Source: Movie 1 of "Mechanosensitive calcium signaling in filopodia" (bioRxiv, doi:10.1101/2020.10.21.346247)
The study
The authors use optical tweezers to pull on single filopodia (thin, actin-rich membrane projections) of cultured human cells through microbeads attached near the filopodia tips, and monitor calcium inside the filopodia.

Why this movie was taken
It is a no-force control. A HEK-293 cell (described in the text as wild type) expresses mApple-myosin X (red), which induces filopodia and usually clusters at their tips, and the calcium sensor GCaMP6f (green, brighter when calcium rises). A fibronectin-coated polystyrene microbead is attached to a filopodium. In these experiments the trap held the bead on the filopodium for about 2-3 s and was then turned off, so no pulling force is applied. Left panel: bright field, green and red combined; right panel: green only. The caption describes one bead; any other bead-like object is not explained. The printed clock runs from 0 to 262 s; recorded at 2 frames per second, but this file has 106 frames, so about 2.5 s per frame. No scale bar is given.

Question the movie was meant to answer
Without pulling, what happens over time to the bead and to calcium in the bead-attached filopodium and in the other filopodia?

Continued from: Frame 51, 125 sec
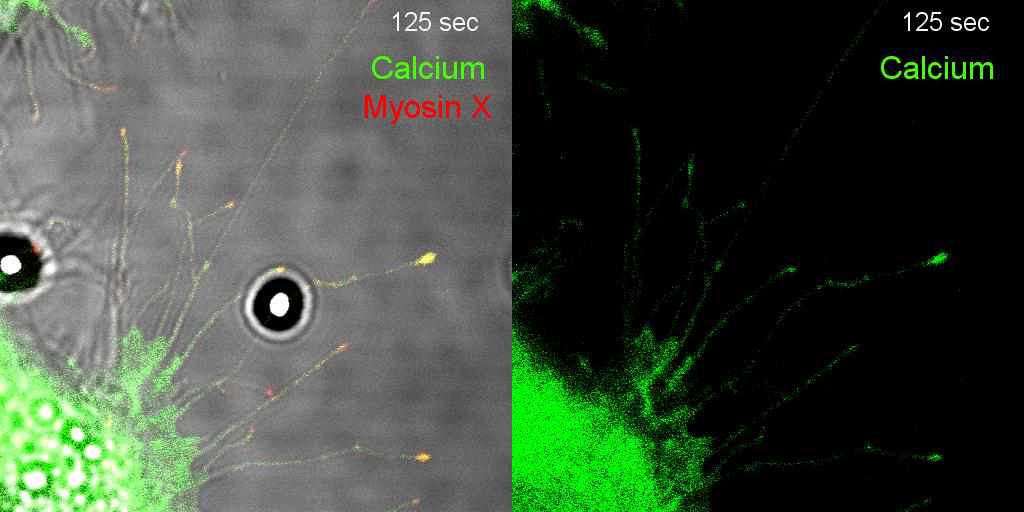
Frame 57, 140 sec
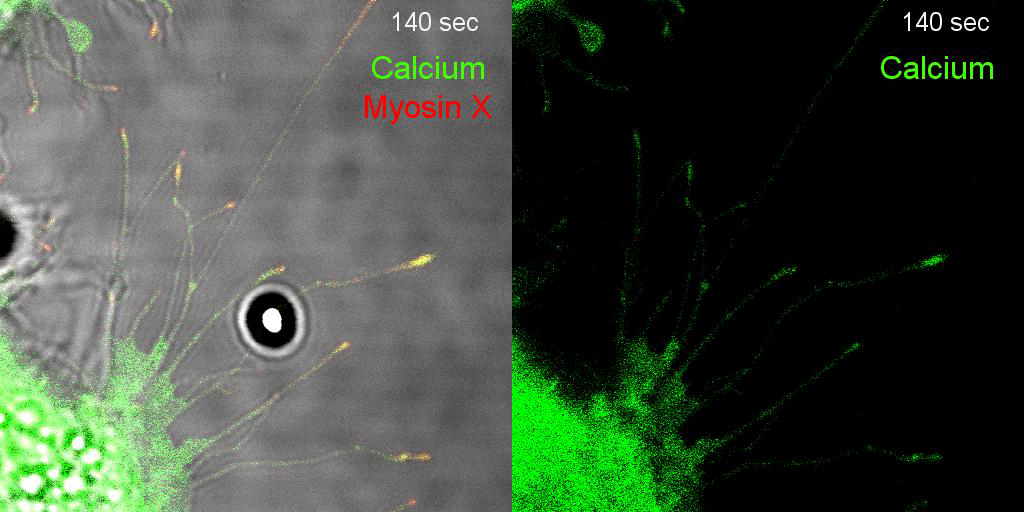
The bead-bearing filopodium keeps bringing its bead toward the cell, netting about a third of a bead diameter. A single jump, partly across the shaft, between 127 and 130 s is probably pivoting; the slower creep afterward keeps one direction and fits actin-coupled traction better. The tip stays nearly in place while its myosin X and GCaMP6f bulb stretches cellward from about 130 s, and another bead-free filopodium does likewise. Such elongation suggests rearward redistribution of contents, not calcium entry caused by the bead. No flash or wave appears.

The long filopodium's GCaMP6f-rich patch also continues cellward, by about half a bead diameter, outpacing the bead's late creep. The bead may therefore slip on the flowing actin or meet drag.

The short filopodium's myosin X tip swings back by 130 s, supporting swinging over growth. Nearby, another myosin X spot advances outward by over half a bead diameter until 135 s, consistent with elongation or motor walking. The lamella fills gaps between filopodial bases, while the bead at the margin wanders out of view.

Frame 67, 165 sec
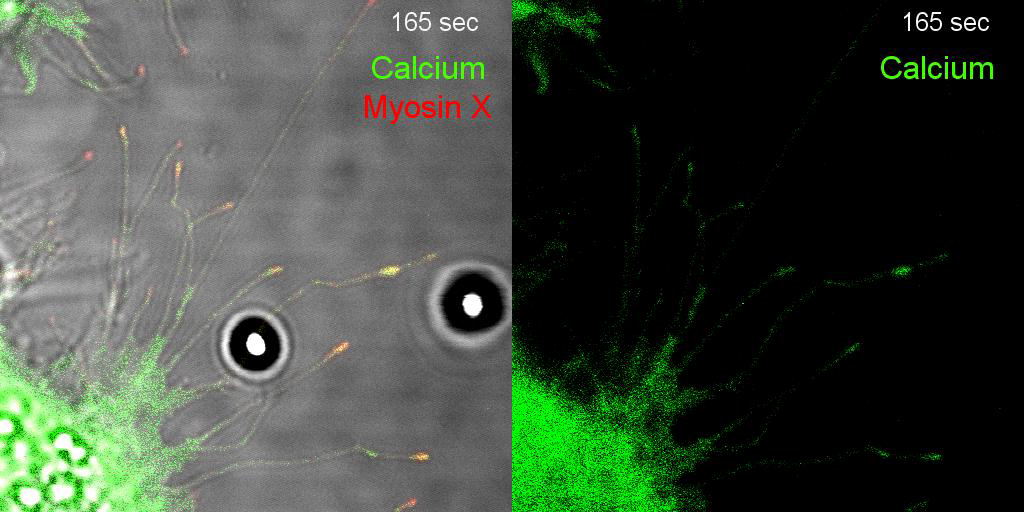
The bead-bearing filopodium is now returning its own contents as well as its bead to the cell. Its myosin X and GCaMP6f bulb stretches by about 147-152 s, then leaves the tip as a compact packet, ending about half a bead diameter farther cellward. The tip stays put at the end of a faint shaft, so the filopodium is not shortening. The bead covers a similar distance with no clear reversal, supporting a shared rearward actin flow, although the packet moves faster late on and the bead may slip or meet drag.

GCaMP6f brightness travels with myosin X, so the earlier bright tip was probably a mobile, cytoplasm-filled swelling rather than sustained tip calcium. No flash or wave appears.

A bead-free long filopodium sends a GCaMP6f-rich patch cellward over a comparable distance while myosin X remains at its tip, so the bead is not needed for this transport. On a thicker shaft, a myosin X spot also runs toward the base until about 147 s. The bead entering from outside drifts close to the bead-bearing tip, but only after the packet began to stretch, and without a calcium response.

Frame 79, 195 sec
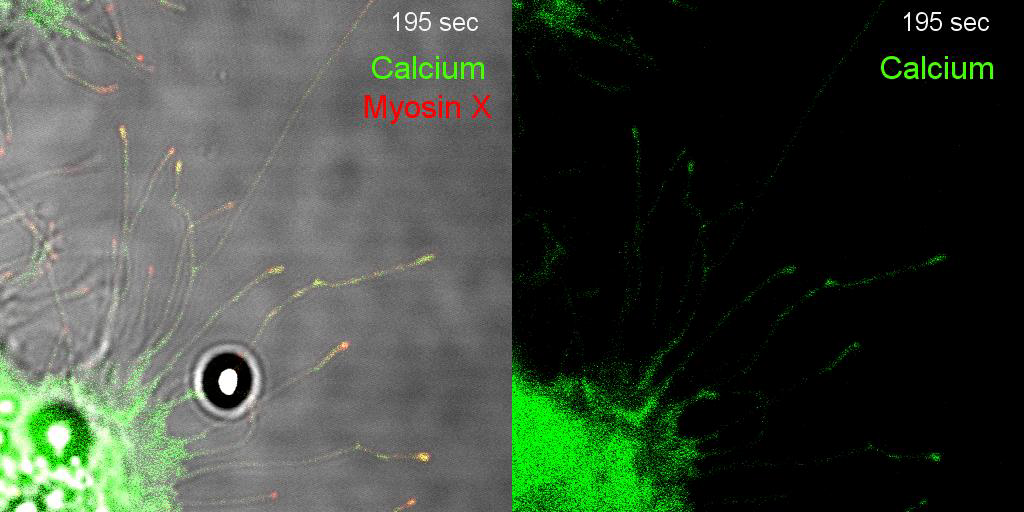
The bead-bearing filopodium keeps hauling its bead inward while its own contents recirculate. The bead moves cellward by about 0.9 of its diameter with only brief sideways or backward wobble, alternating along-shaft steps with sideways ones, and now nears the filopodial bases. The tip stays in place, so transport coupled to rearward actin flow still fits best.

The myosin X and GCaMP6f packet keeps pace with the bead, covering almost the same distance until about 190 s, which strengthens the case for one shared flow. It then fades before the kink, while the shaft and kink fill and the tip regains signal from 175 s. "Returning its contents to the cell" was therefore too strong: the packet never visibly reached the cell. Its contents probably spread along the shaft, and myosin X may have walked to the tip again. The long bead-free filopodium likewise loses its GCaMP6f patch near its kink and regains a compact tip. Neither shows a calcium flash or wave, even with the bead close to the cell.

Near the margin, a myosin X spot slips back, then advances about half a bead diameter after 180 s, probably filopodial regrowth or motor walking. The lamellar fan splits into ridges, though focus may contribute.

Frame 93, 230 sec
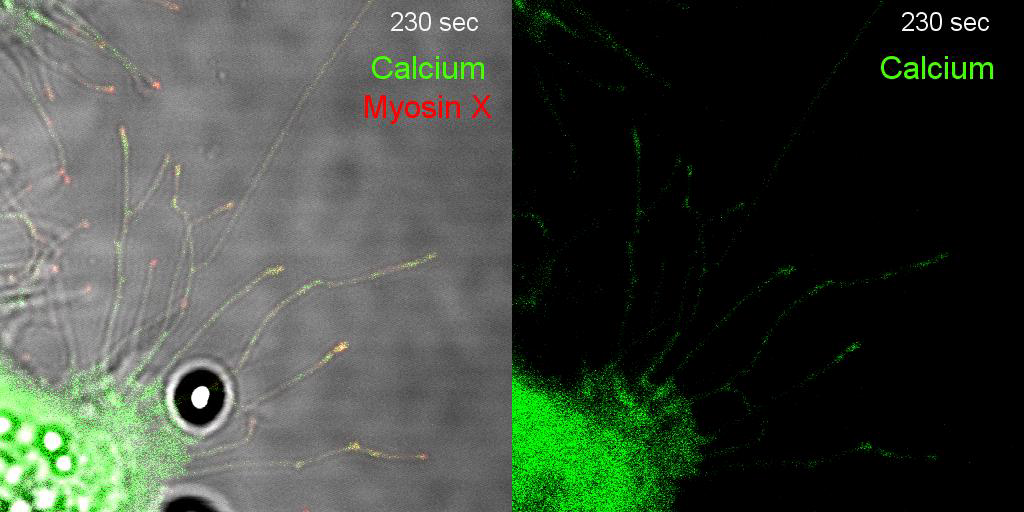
The filopodium has now brought its bead to the cell edge. The bead moves cellward by about two-thirds of its diameter, fastest before 207 s, then more slowly apart from a late sideways step. The tip stays in place and more shaft emerges behind the bead, so transport along the shaft by actin-coupled adhesion still fits best. The lamella also fills the bay beside the bead, so late in this interval the cell is advancing to meet it.

Within the bead filopodium, the tip and kink swellings spread into the shaft. On the lower long filopodium, GCaMP6f and myosin X leave the tip and collect at a pre-existing kink by 225 s, repeating its earlier cycle without a bead. Neither shows a flash or propagating wave. A bead-free branched filopodium does: GCaMP6f rises to less than twice its resting level along its shaft at 220-222 s and falls back by 225 s, while its shape holds and its neighbours stay level. A weak, brief spontaneous calcium rise is likely, though one or two frames cannot prove it. Saturation near the margin limits detection of calcium where the bead meets the cell.

Among the upper filopodia, a myosin X spot advances about half a bead diameter after 207 s, probably at an elongating tip. The dark sphere crosses the cell freely, still unattached.

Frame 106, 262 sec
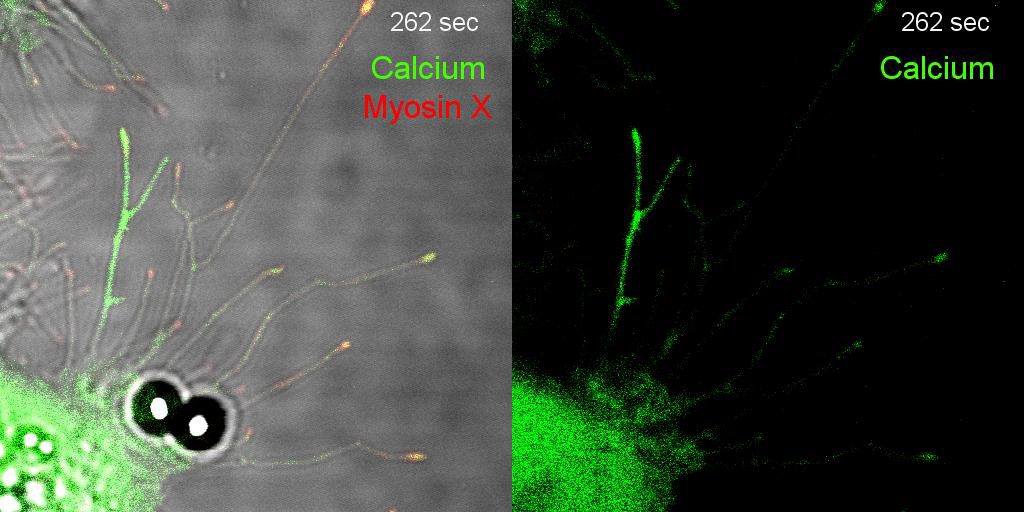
A bead-free branched filopodium undergoes strong, repeated calcium rises while the bead-bearing one stays quiet. After brightening to about twice its resting level at 235 s and dimming by 240 s, it is still dim at 255 s, jumps severalfold in GCaMP6f at 257 s, drops by more than half at 260 s and is bright again at 262 s. Its shape holds and myosin X does not rise in proportion, so refocusing or filling is unlikely. Shaft, side branch and basal spur light together, suggesting connected cytoplasm. The cell margin at its base shows no matching jump, which favours a source within the filopodium, such as entry through its membrane, although the steps are too fast to show where calcium entered. This also makes the earlier flashes more credible as spontaneous calcium.

The tethered bead moves almost one diameter farther, fastest between 240 and 252 s, then slows over the cell margin; a wandering second bead meets it without an evident calcium response. In the bead's filopodium, GCaMP6f and myosin X regather at the tip; the lower long filopodium does the same, completing another cycle. From about 250 s a bright myosin X and GCaMP6f swelling also enters view on the outer part of the long upper filopodium. Without external pulling, bead transport therefore continued without a distinct calcium rise in its filopodium.

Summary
This HEK-293 cell's filopodia transport material even when nothing pulls on them. From 0 to 262 s the fibronectin bead travels about six and a half bead diameters along its filopodium, from the tip to the cell margin. That is about 14 µm, or 50-60 nm/s on average, if the beads match the 2.19 µm ones used in similar experiments [PMC6689027]. The tip hardly moves and bare shaft appears behind the bead, so the filopodium is not shortening. The likeliest mechanism is integrins coupling the bead to rearward-flowing actin, although neither was labelled. Steady travel emerges by about 30-40 s, and the bead reaches the cell edge by about 230 s. Three packets of myosin X and GCaMP6f leave the tip in turn and move cellward behind the bead, keeping nearly its pace for long stretches (about 40-52, 100-115 and 165-190 s), while the tip refills each time. This fits one shared flow, with motor traffic and shifting cytoplasm. Calcium probably rises in bead-free filopodia: a straight one flashes at 85 s, and a branched one rises weakly at 222 and 235 s and strongly at 257 and 262 s, dipping at 260 s. The bead's filopodium shows neither. The cell edge remodels throughout.

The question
Partly answered. The bead's fate is clear: compare 0, 30, 85, 140 and 262 s. In its filopodium I saw no distinct calcium rise or wave. Bead-free filopodia brightened severalfold at 85, 257 and 262 s, so the sensor can report such rises here, and those rises needed no bead. In the study's movie of a pulled filopodium (Movie 2A), GCaMP6f in the shaft rises about tenfold and stays high for over a minute, a response that would not be missed here. The calcium answer has limits. The bead-bearing tip is bright from 0 s with no pre-bead baseline, and its later changes track myosin X, suggesting cytoplasmic volume or focus. Sensor brightness also steps across the whole cell at 60 and 85 s, at least partly from imaging. Flashes shorter than 2.5 s could be missed, and saturation hides calcium near the cell. One unpulled and one pulled example cannot show that force is required.

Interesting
First, the calcium rises stay local and can repeat. The branched filopodium lights together with its side branch while neighbours and the adjoining cell margin show no matching jump, suggesting a source within it, perhaps entry through its own membrane. I am fairly confident of the 257-262 s rises, less so of the one-frame flash at 85 s and the weak rises before, and unsure of the source. Faster imaging with a calcium-insensitive volume marker, calcium-free medium and channel blockers would test this.

Second, myosin X and GCaMP6f packets leave tips with or without a bead, and the tips refill. In other cells, retreating myosin X patches move at the speed of photoactivated actin in filopodia [PMC6689027], which fits carriage by the flow; motors walking back to the tip is my guess. The movement is clear, the mechanism uncertain. Labelled actin, a membrane marker and motor-dead myosin X would separate these.

Third, the long filopodium loses its sharp kink between 37 and 40 s and later runs nearly straight, without a detectable calcium rise. A side attachment may have released under internal tension, but bending or focus could contribute. Adhesion imaging and laser severing to measure recoil would test it.

